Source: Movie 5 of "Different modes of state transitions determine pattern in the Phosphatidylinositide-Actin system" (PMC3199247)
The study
The authors depolymerise actin in Dictyostelium discoideum cells with latrunculin A, remove the drug, and film how the actin cortex reorganises in relation to PTEN, a phosphatase that converts the membrane lipid PIP3 to PIP2.

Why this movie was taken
To look at actin in a cell that has no PTEN. It shows a PTEN-null cell (AX2 background) recovering from 5 µM latrunculin A. The cell expresses LimEΔ-GFP, a label for filamentous actin; brighter means more filamentous actin close to the glass. Imaging is by TIRF, which shows only the region near the substrate-attached cell surface. Single greyscale panel. The stated frame interval is 1 s; the printed clock, in seconds, runs from 0 to 998, but only about 500 of the file's 1000 frames are distinct. The scale bar is unlabelled, probably 10 µm as in the matching figure.

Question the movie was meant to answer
How is filamentous actin arranged at the attached surface of a cell without PTEN, and does that arrangement change over time, where and how?

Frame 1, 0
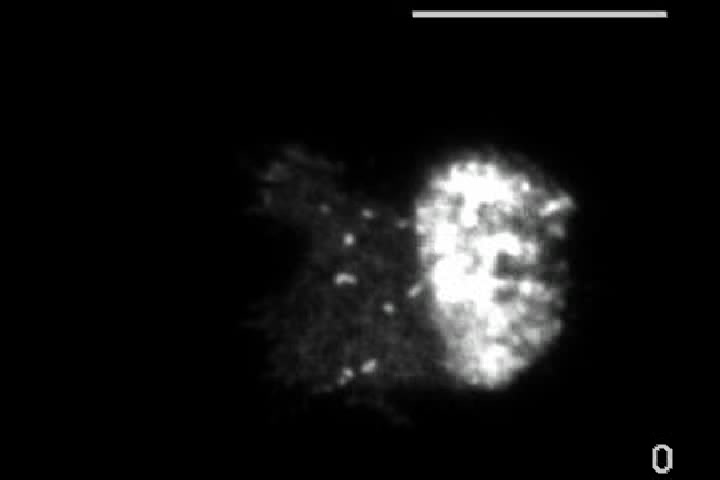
The filamentous actin in this PTEN-null cell's attached cortex is already divided into two sharply different states. LimEΔ-GFP, which binds filamentous actin, shows a dense, clumpy network filling one side of the contact area, roughly 6 by 9 µm if the bar is 10 µm. The rest of the contact area has only a faint meshwork, with scattered short foci and ragged, thin projections at its margin. The foci could be small sites of Arp2/3-driven assembly or of endocytosis, but one marker cannot tell. The dense zone is uneven, with darker gaps, yet it ends abruptly against the sparse cortex.

Normally, PI3-kinases make PIP3 from PIP2 and PTEN reverses the reaction. In wild-type Dictyostelium recovering from latrunculin, which sequesters actin monomers, actin waves travel across the attached membrane and separate PIP3-rich territory from PTEN-rich territory. Without PTEN, PIP3 probably persists longer, although other phosphatases can degrade it; neither lipid is labelled here.

The experiment therefore probes whether actin can still form distinct, changing domains without PTEN. The two-state pattern suggests that it can form them, but one frame cannot show whether the dense zone is an advancing wave, a stable patch or a leading region, or partly reflects closer contact with the glass.

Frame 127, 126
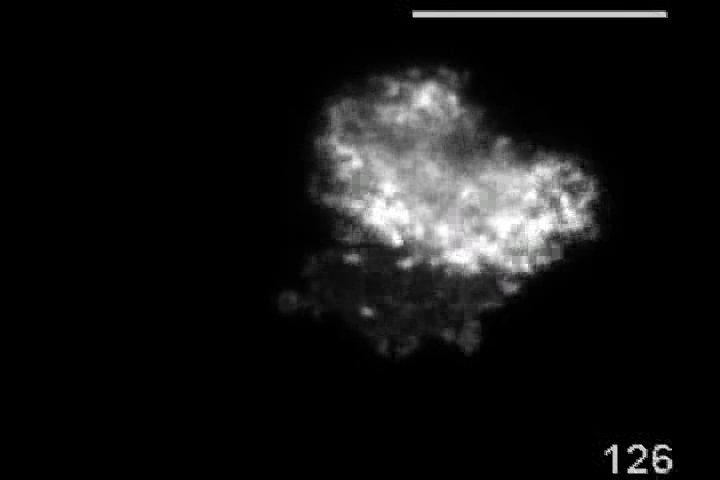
The dense actin domain is not a stable patch: it collapses and then regrows from what is left. Within about 48 s, LimEΔ-GFP signal shrinks from about 41 to 9 µm², a remnant roughly 3.5 µm across at one end of the old zone. Loss proceeds from the outer margin, while the border facing the sparse cortex hardly moves. About half of the vacated area keeps a faint cortex in contact with the glass, so actin there was probably disassembled rather than merely lifted away. The rest lost contact as the outer margin withdrew about 3 µm, leaving thin threads that look like retraction fibres.

From about 50 s the remnant expands to some 11 by 8 µm. It mostly pushes the cell margin outward, while its inner border advances more slowly, about 2 µm, into the sparse cortex. By 126 s that border carries the densest actin, with a looser network behind it, resembling wild-type wave fronts.

Actin domains can therefore shrink and spread without PTEN. Regrowth probably reflects self-reinforcing assembly, perhaps through Ras, PIP3 and Arp2/3, and the collapse a delayed inhibition; none of these is labelled here.

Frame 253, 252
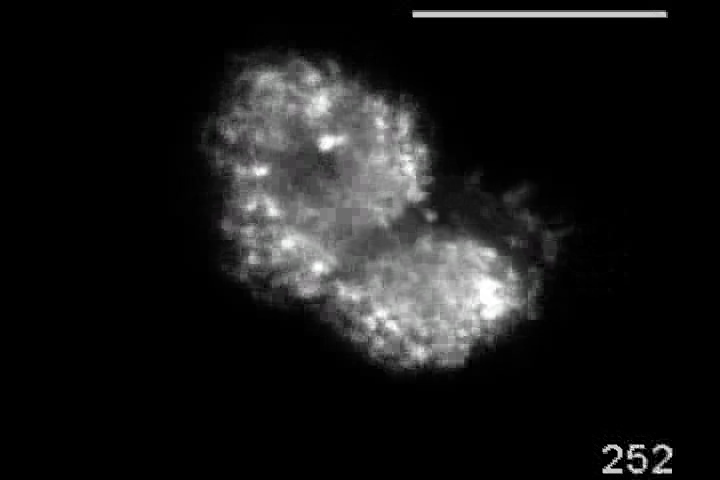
The cell breaks its single actin domain into two, and these then behave as separate dynamic territories. By 148 s the dense zone narrows in the middle. By 168 s LimEΔ-GFP marks two dense areas linked only by sparse cortex, consistent with actin disassembly there while both ends sustain assembly. The lower domain lengthens to about 11 µm, then pinches off a 2–3 µm patch that is gone by 232 s. The upper one grows from about 6 to 9 µm across.

The upper domain also fires a front inside itself. A dense patch near its centre at 206–212 s bends by 216–222 s into an arc that moves outward by about 1–2 µm and fades by 240 s. On its concave side actin falls to about half, while the surrounding network stays dense, as if a small wave had left thinned cortex behind. An endocytic cup could look similar.

The territories trade places: dense actin now occupies much of the cortex that was sparse at 126 s, while the far side has become sparse and ragged. The lower domain has a dense rim around a looser interior at 210–232 s, strengthening the resemblance to a wave front. By 252 s the domains meet, and their facing borders are dim, whereas the far border stays dense. Colliding wave fronts annihilate in other Dictyostelium cells (PMC3669376); that may apply here.

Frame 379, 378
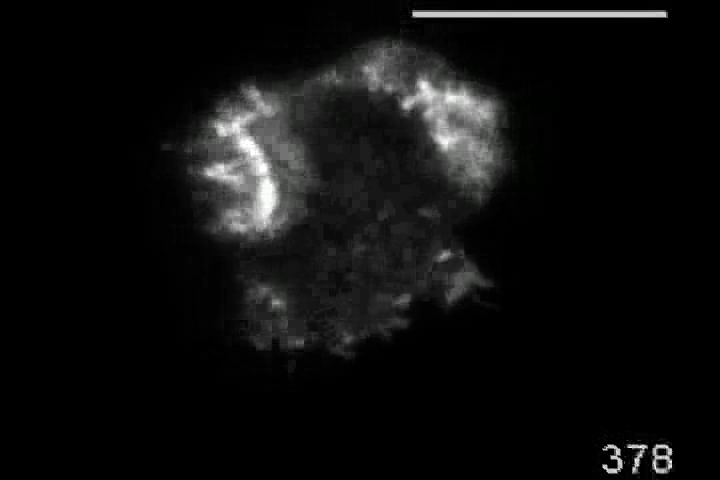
The cell clears its dense actin from the inside outward, then reignites assembly at the margin and sends a front back inward. The two domains first merge where they join, with their facing borders still dim. This fits reports that colliding fronts annihilate while the territories they enclose fuse (PMC3669376). The patch of upper domain that the small arc had thinned keeps losing actin, and by 272 s a hole about 3 µm wide has opened there. It joins the cleft by about 294 s, and by 336 s the sparse centre is some 7 by 8 µm. Delayed inhibition, strongest where a front has already passed, could explain this.

From about 344–356 s, LimEΔ-GFP marks a newly dense rim along the margin, with a looser band and then sparse cortex inside it. In wild-type waves, such a looser zone is PIP3-rich; here that is a guess. On the left the rim moves inward about 2.4 µm between 360 and 378 s, while the margin withdraws less than 1 µm, so it is probably a travelling front. At the top and right, rim and margin move inward more nearly together.

The lower arm is lost from 336 s. By 378 s two main marginal patches remain, the left one led by a 4 µm dense arc. Faint meshwork and foci in the cleared cortex argue against simple lifting.

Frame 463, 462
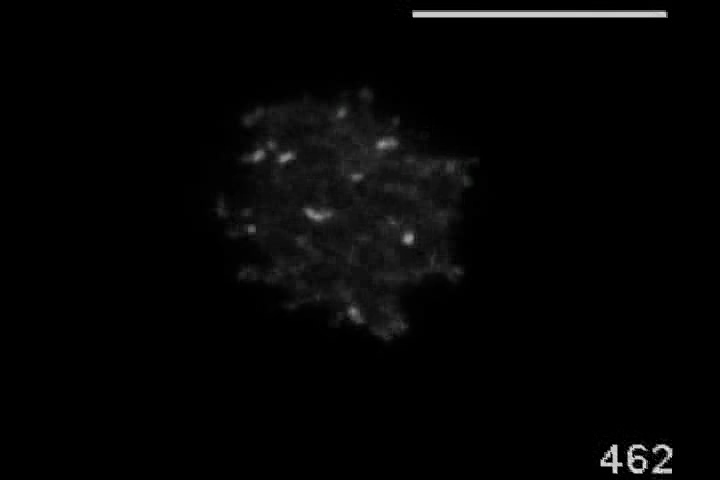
The cell now loses both remaining actin domains, and its whole attached cortex enters the sparse state. The right patch goes first, within about 14 s. In that time the left patch's dense arc moves on inward by about 1.3 µm across the looser band, roughly twice as far as the margin withdraws, and thickens into a block. That supports a front travelling inward from the margin, with retraction contributing. The front stalls from about 390 s, dims across its width from about 396 s and is almost gone by 420 s. This looks more like assembly failing throughout the domain than a wave travelling on. The contact area shrinks from about 13 to 10 µm across.

LimEΔ-GFP now marks a faint meshwork with short foci. They appear first on the side that had cleared earlier, are most numerous around 420–434 s, and later form where the left patch stood. Their changing pattern between views suggests short-lived, local Arp2/3 assembly, possibly endocytic and fed by actin released from the domains. Without PTEN, the large domains can therefore switch off completely while small-scale assembly continues.

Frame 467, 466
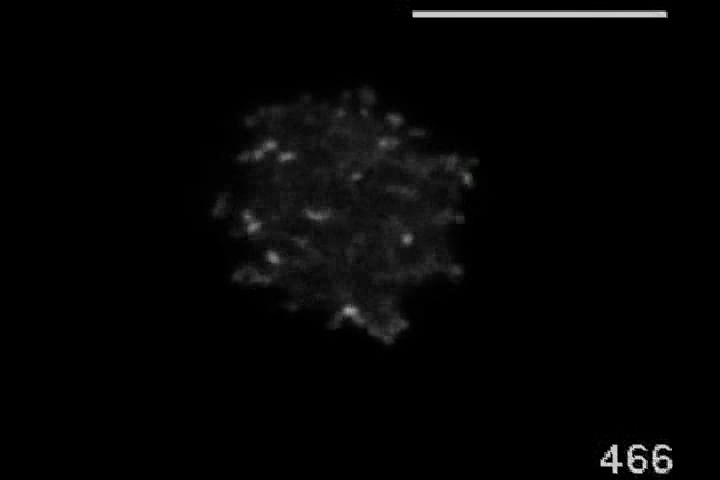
The cell stays in the sparse state, but its small actin foci turn over in place within seconds. Near the left margin, LimEΔ-GFP marks a focus about 0.5 µm wide that is absent at 462 s, faint at 464 s and distinct at 466 s, while a neighbour enlarges. Over the same 4 s, a short arc near the cell centre and a round focus to its right both dim without moving noticeably.

This directly supports the earlier inference of brief, local assembly. In other work, Arp2/3-driven actin bursts at clathrin pits in Dictyostelium last roughly ten seconds, so some foci may be endocytic. Dimming could then mean disassembly or inward movement out of the TIRF zone.

Most gains lie near the margin, including a focus at the lower edge that widens into an arch of about 1.3 µm. These may be small protrusions or adhesion sites rather than endocytosis. None has yet spread into a domain, so local assembly alone does not suffice to restart one over this interval.

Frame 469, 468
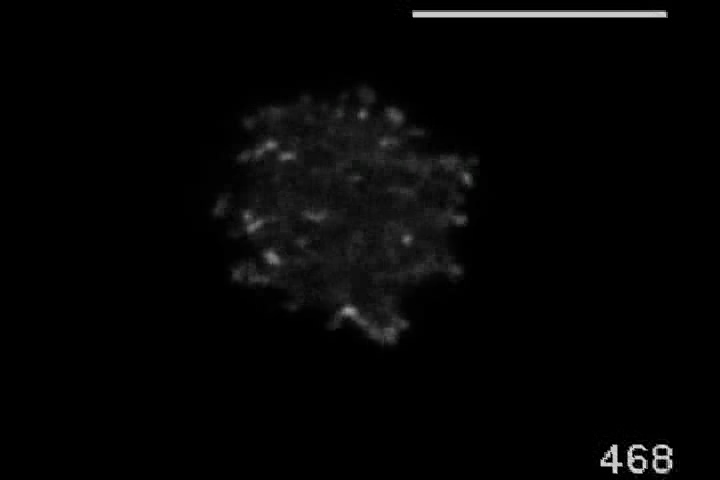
The cell remains in the sparse state, and its foci keep turning over, with losses inside the contact area and most gains at its edge. LimEΔ-GFP continues to fade in the short central arc and now also in a small focus above it, while the round focus to the right dims only slightly. None of these visibly moves, which fits local disassembly or, if they are endocytic, departure from the TIRF zone.

Near the upper margin, one focus becomes distinct and its neighbour enlarges slightly; another strengthens at the right margin. The arch at the lower edge now joins brighter actin in the adjacent projection, forming a band roughly 3 µm long. The cell outline there barely advances, so this actin is probably reinforcing an existing projection or attachment, though it could be an early protrusion. The band stays narrow and has not spread inward, so it is not yet a new domain, and 2 s is too short to tell whether it will become one.

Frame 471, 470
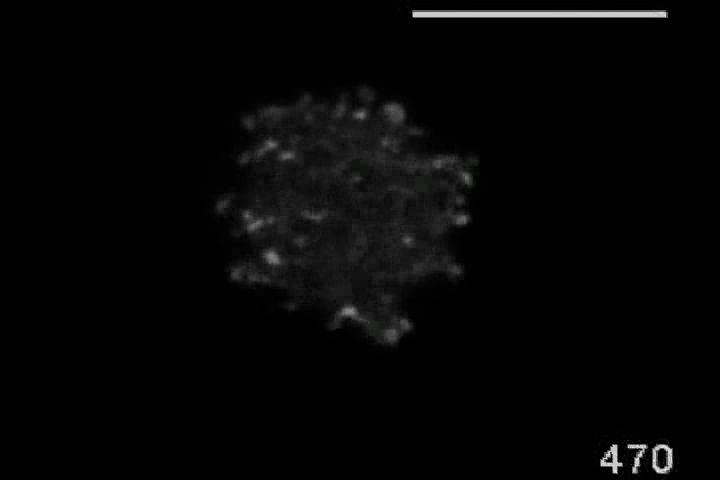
The cell is still in the sparse state, and the band along its lower projection is already breaking up rather than seeding a domain. LimEΔ-GFP fades in the band's middle, leaving the arch at one end and two separate foci at the projection's tip. The outline there hardly moves, so local disassembly is more likely than retraction. This weakens my suggestion that the band was reinforcing the projection as a unit; it was probably a brief overlap of neighbouring assembly sites.

Elsewhere, the upper-margin focus widens from about 0.6 to 0.8 µm, and a small focus becomes distinct at the upper right margin. Just inside the upper margin, an elongated focus shrinks, and the round focus on the right continues the steady fade under way since 462 s. Several left-side foci persist, so lifetimes vary. Assembly thus continues mainly at the edge, perhaps in small protrusions or adhesions, without spreading between sites.

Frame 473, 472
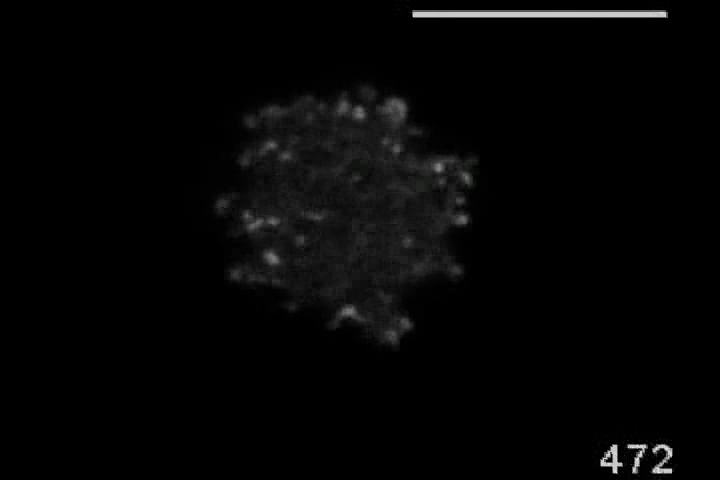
The cell remains in the sparse state, with new foci appearing beside existing ones while others fade in place. LimEΔ-GFP marks a second distinct focus next to the one at the upper margin, about 0.6 µm away, and another about 0.4 µm wide just inside the upper right margin. A focus at the right margin strengthens too. On the left, a faint spot inside the margin becomes distinct as its neighbour dims, so gains are not confined to the outermost edge. With no bridge of moving signal between these pairs, separate assembly sites seem likelier than one site migrating.

The arch, the foci at the projection's tip and the upper left pair weaken while the outline barely moves, favouring local disassembly. The round focus on the right and the central arc, fading since 462 s, are still faintly present. Having lasted over 10 s, they fit a single brief clathrin-associated burst less well, though slower endocytic events remain possible. Gains and losses roughly balance, and no domain is restarting.

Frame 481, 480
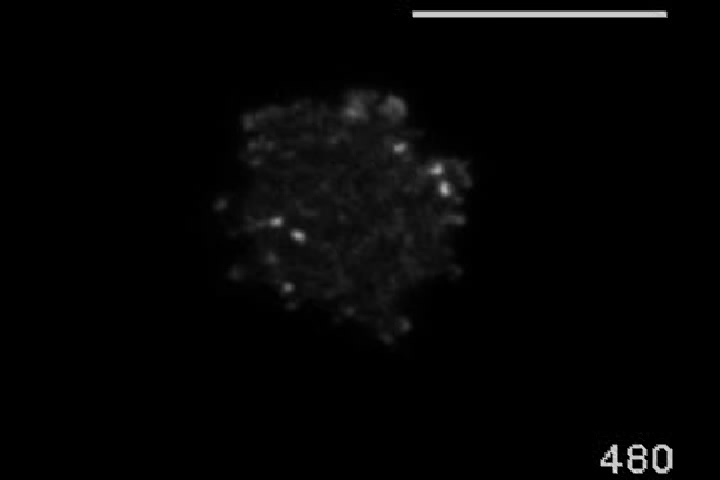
The cell shifts its small-scale actin assembly from the edge to a few compact sites just inside it, while the contact area as a whole stays sparse. LimEΔ-GFP strengthens within 4 s in a left-hand pair and in three foci near the upper right margin, each about 0.5 µm wide. Another appears inside the lower left margin between 476 and 480 s. Several grew from faint spots already present at 472 s and shifted at most about 0.3 µm, so actin probably built up locally. Their size and rapid rise fit endocytic bursts better than protrusions, though without a clathrin marker that is a guess.

Meanwhile the arch is nearly gone, the projection's tip foci dim, and the central arc and right-hand round focus have disappeared. The margin barely retracts, favouring disassembly. The two upper-margin foci blur into a dim patch about 1.4 µm wide, so neighbouring sites can merge after all. That patch has not become dense or spread inward, so no domain is restarting.

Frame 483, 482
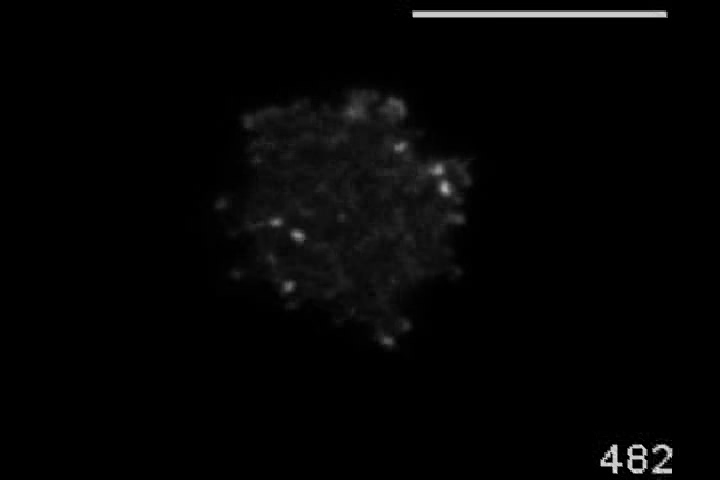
The cell holds the sparse state, and its compact actin sites keep their places while most of the older ones begin to lose actin. LimEΔ-GFP strengthens slightly in the youngest, the lower left focus. The outer member of the left-hand pair dims most, by roughly a fifth. Its partner and two of the three upper right foci lose about a tenth, and only the outermost upper right focus holds level. None moves by more than about 0.1 µm, so assembly and disassembly are probably balanced separately at each site. This order, with the latest site still rising as earlier ones fall, fits endocytic bursts at different stages, although stationary adhesion sites are not excluded.

At the tip of the lower projection, a focus that had been fading becomes distinct again, about 0.6 µm wide, while its neighbour stays dim and the outline barely advances. Renewed local assembly is likely, so the shift away from the edge that I described at 480 s was not complete. No focus has spread into the surrounding meshwork, and no domain is restarting.

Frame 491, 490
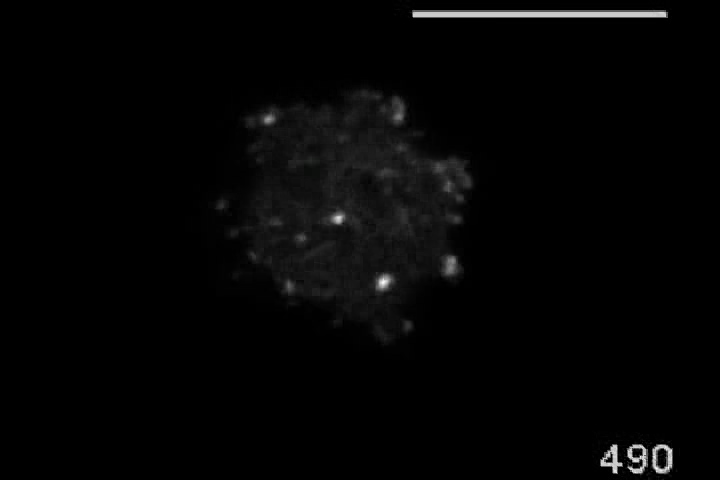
The cell replaces one generation of compact actin sites with another, while the cortex between them stays sparse. The foci that brightened around 472–480 s now fade almost in place. LimEΔ-GFP falls steadily in the left-hand pair and the upper right foci, slightly later in the outermost of these, and most are faint by 490 s. A bright phase of roughly 10–15 s fits brief Arp2/3 bursts at clathrin pits better than lasting adhesions. In other recovering cells, foci of this kind coincide with clathrin (PMC2851664), though clathrin is unlabelled here. The projection's tip focus also fades, so its renewal was brief.

Meanwhile a faint central spot brightens from 484 s, and new foci build up at the upper left and right margins, mainly after 486 s. Near the lower right edge, two spots about 0.6 µm apart at 486 s become one focus about 0.8 µm wide by 488 s. Their networks probably join as both grow. This focus and the right-margin one are larger than most earlier sites, so they could be something other than single pits, but neither has spread into a domain.

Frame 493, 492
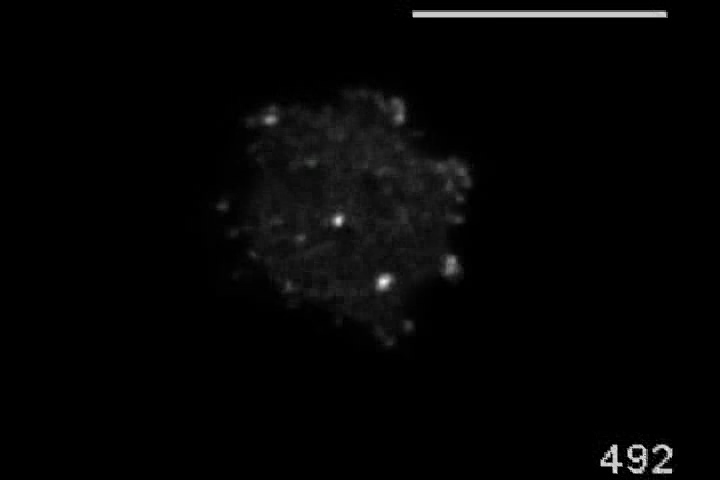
The cell is still in the sparse state, and its newest actin sites have reached a plateau while the older ones continue to lose actin. LimEΔ-GFP holds level, or nearly so, in the foci that built up over the last few seconds: those at the upper left, upper and right margins, the central one and the larger one near the lower right edge. The small lower left focus and the remnants of the earlier upper right pair dim. None shifts by more than about 0.1 µm and the outline barely moves, so local disassembly is more likely than retraction. The surrounding meshwork does not fade with them, which argues against a general drop in signal.

The sites therefore differ by age rather than by position: those at the margin behave like those inside. That fits brief bursts of local assembly, each rising for several seconds before a short plateau. A faint spot inside the upper left cortex becomes distinct, probably the start of another site. The large lower right focus is no wider than before, so it still shows no sign of seeding a domain.

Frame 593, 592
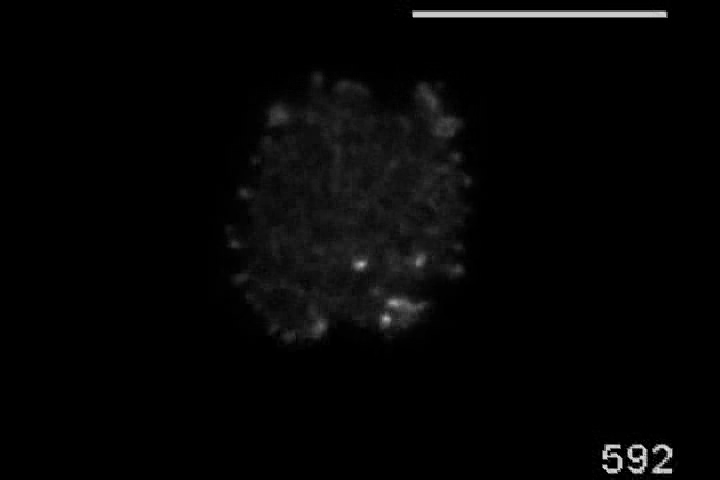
The cell begins to rebuild larger actin patches at its margin, but each fails before becoming a travelling domain. At the upper right, LimEΔ-GFP marks a ring about 2 µm wide by 516 s that fills into a dense patch by 520–524 s. It loosens over 532–560 s, is dense again from 564 s with the margin up to about 1 µm farther out, and fades by 592 s. A lower left patch, densest along its inner edge at 542 s, fills to about 2.6 by 1.9 µm by 552 s, then dims from 556 s to a faint flap by 568 s. The margin gains about 1 µm there, so these patches probably drive protrusion. A third forms by 576 s at the lower right, where the large focus seen at 492 s had faded by 508 s. It reaches almost 3 µm along the margin by 580 s and has shrunk to about 1.8 by 1.3 µm by 592 s. A patch 2–3 µm long is therefore not enough to start a domain.

Compact interior foci multiply around 542–560 s, then are largely gone by 576 s. Competition for actin is possible, but at 542 s foci and patches coexist. One focus reappears within 0.6 µm of the centre from 492 to 560 s, so my single-burst reading does not suit every site: it either persisted or fired repeatedly.

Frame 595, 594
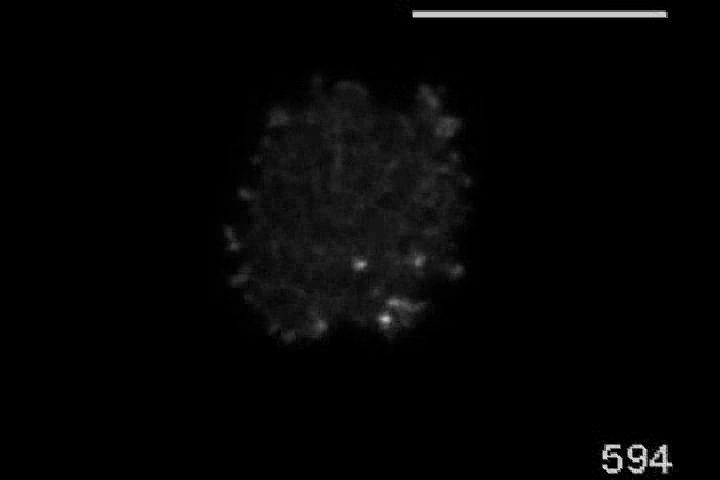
The cell keeps its sparse cortex over these 2 s, while the lower right actin patch shifts its balance from one part to another without spreading or advancing. LimEΔ-GFP in the patch's inner band, about 1.5 µm long, falls by roughly a fifth, while the compact focus on its outer side strengthens. Neither shifts by more than about 0.1 µm, so the patch may contain at least two assembly sites with separate balances of assembly and disassembly, rather than one coherent front. Because the band was already fading, the patch as a whole is probably failing.

At the left margin, a faint spot becomes distinct beside an existing focus, about 0.5 µm away, as the upper left margin focus weakens. The outline barely moves, so local turnover is more likely than protrusion or retraction. The two bright interior foci stay in place and both dim by about a tenth.

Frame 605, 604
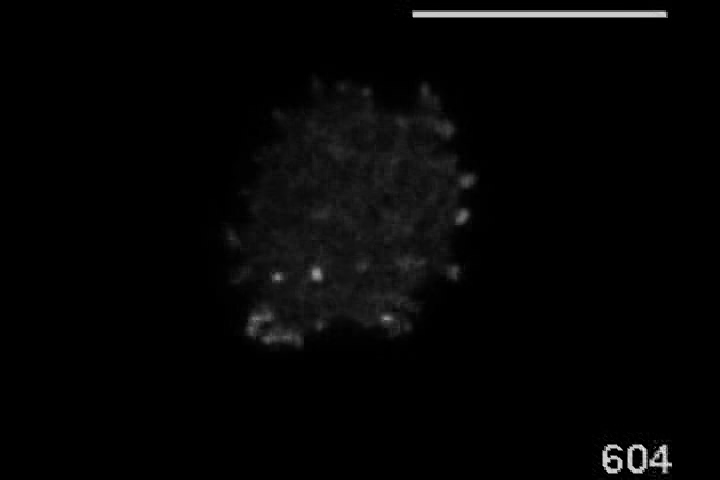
The cell moves its strongest marginal actin assembly from the lower right to the lower left, where another patch starts as the earlier one fails. In the lower right patch, LimEΔ-GFP falls first in the inner band, largely gone by 600 s, and later in the compact focus, which dims at 604 s. This supports the idea of two independently balanced sites. At the lower left, separate foci at 600 s grow by 604 s into an arc and a band spanning about 2 µm. The margin bulges out slightly there, so assembly is probably driving protrusion; whether the patch becomes a domain is still open.

Inside the cell, both bright foci fade in place, while new ones rise to the left of the central one, about 1.6 µm away by 600 s and a further 1.5 µm away by 604 s. Old and new coexist, so no single focus migrated; chance or local excitation of neighbours could explain the sequence. Two foci also brighten at the right margin as left-margin sites weaken.

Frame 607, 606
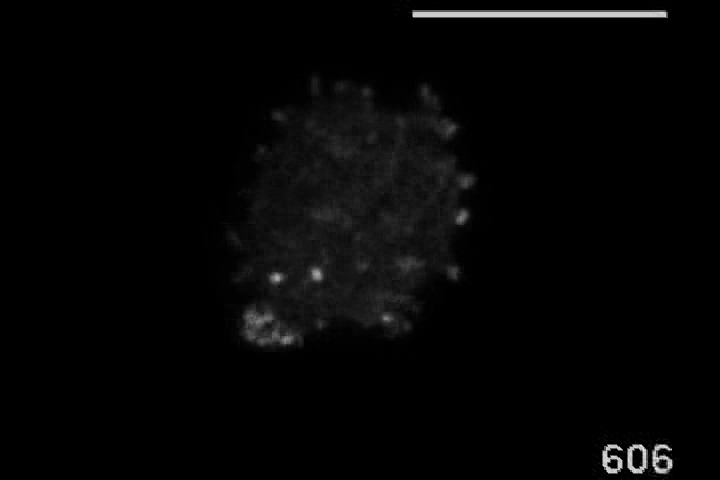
The cell joins its separate lower left assembly sites into one continuous actin patch, and the patch is gaining actin almost throughout. LimEΔ-GFP, confined at 604 s to an arc and a band, now spans a clumpy network of about 2.4 by 1.5 µm with small dark holes. The arc, the gap between the sites and the near part of the band all brighten by roughly a third to a half; only the band's far tip does not. New assembly is therefore more likely than redistribution alone, with both sites growing as the space between them fills. The outer margin gains only about 0.1–0.2 µm and the inner border does not advance, so the patch is not yet a travelling domain. The mesh texture recalls the dense zones seen earlier and is probably Arp2/3-built. Earlier patches of this size failed, so size alone does not show that this one will go on.

Inside the cell, the newer left focus brightens and widens slightly while its older neighbour stays nearly level, both in place, as expected if they started at different times. The lower right remnant keeps fading, and the upper right-margin focus dims too.

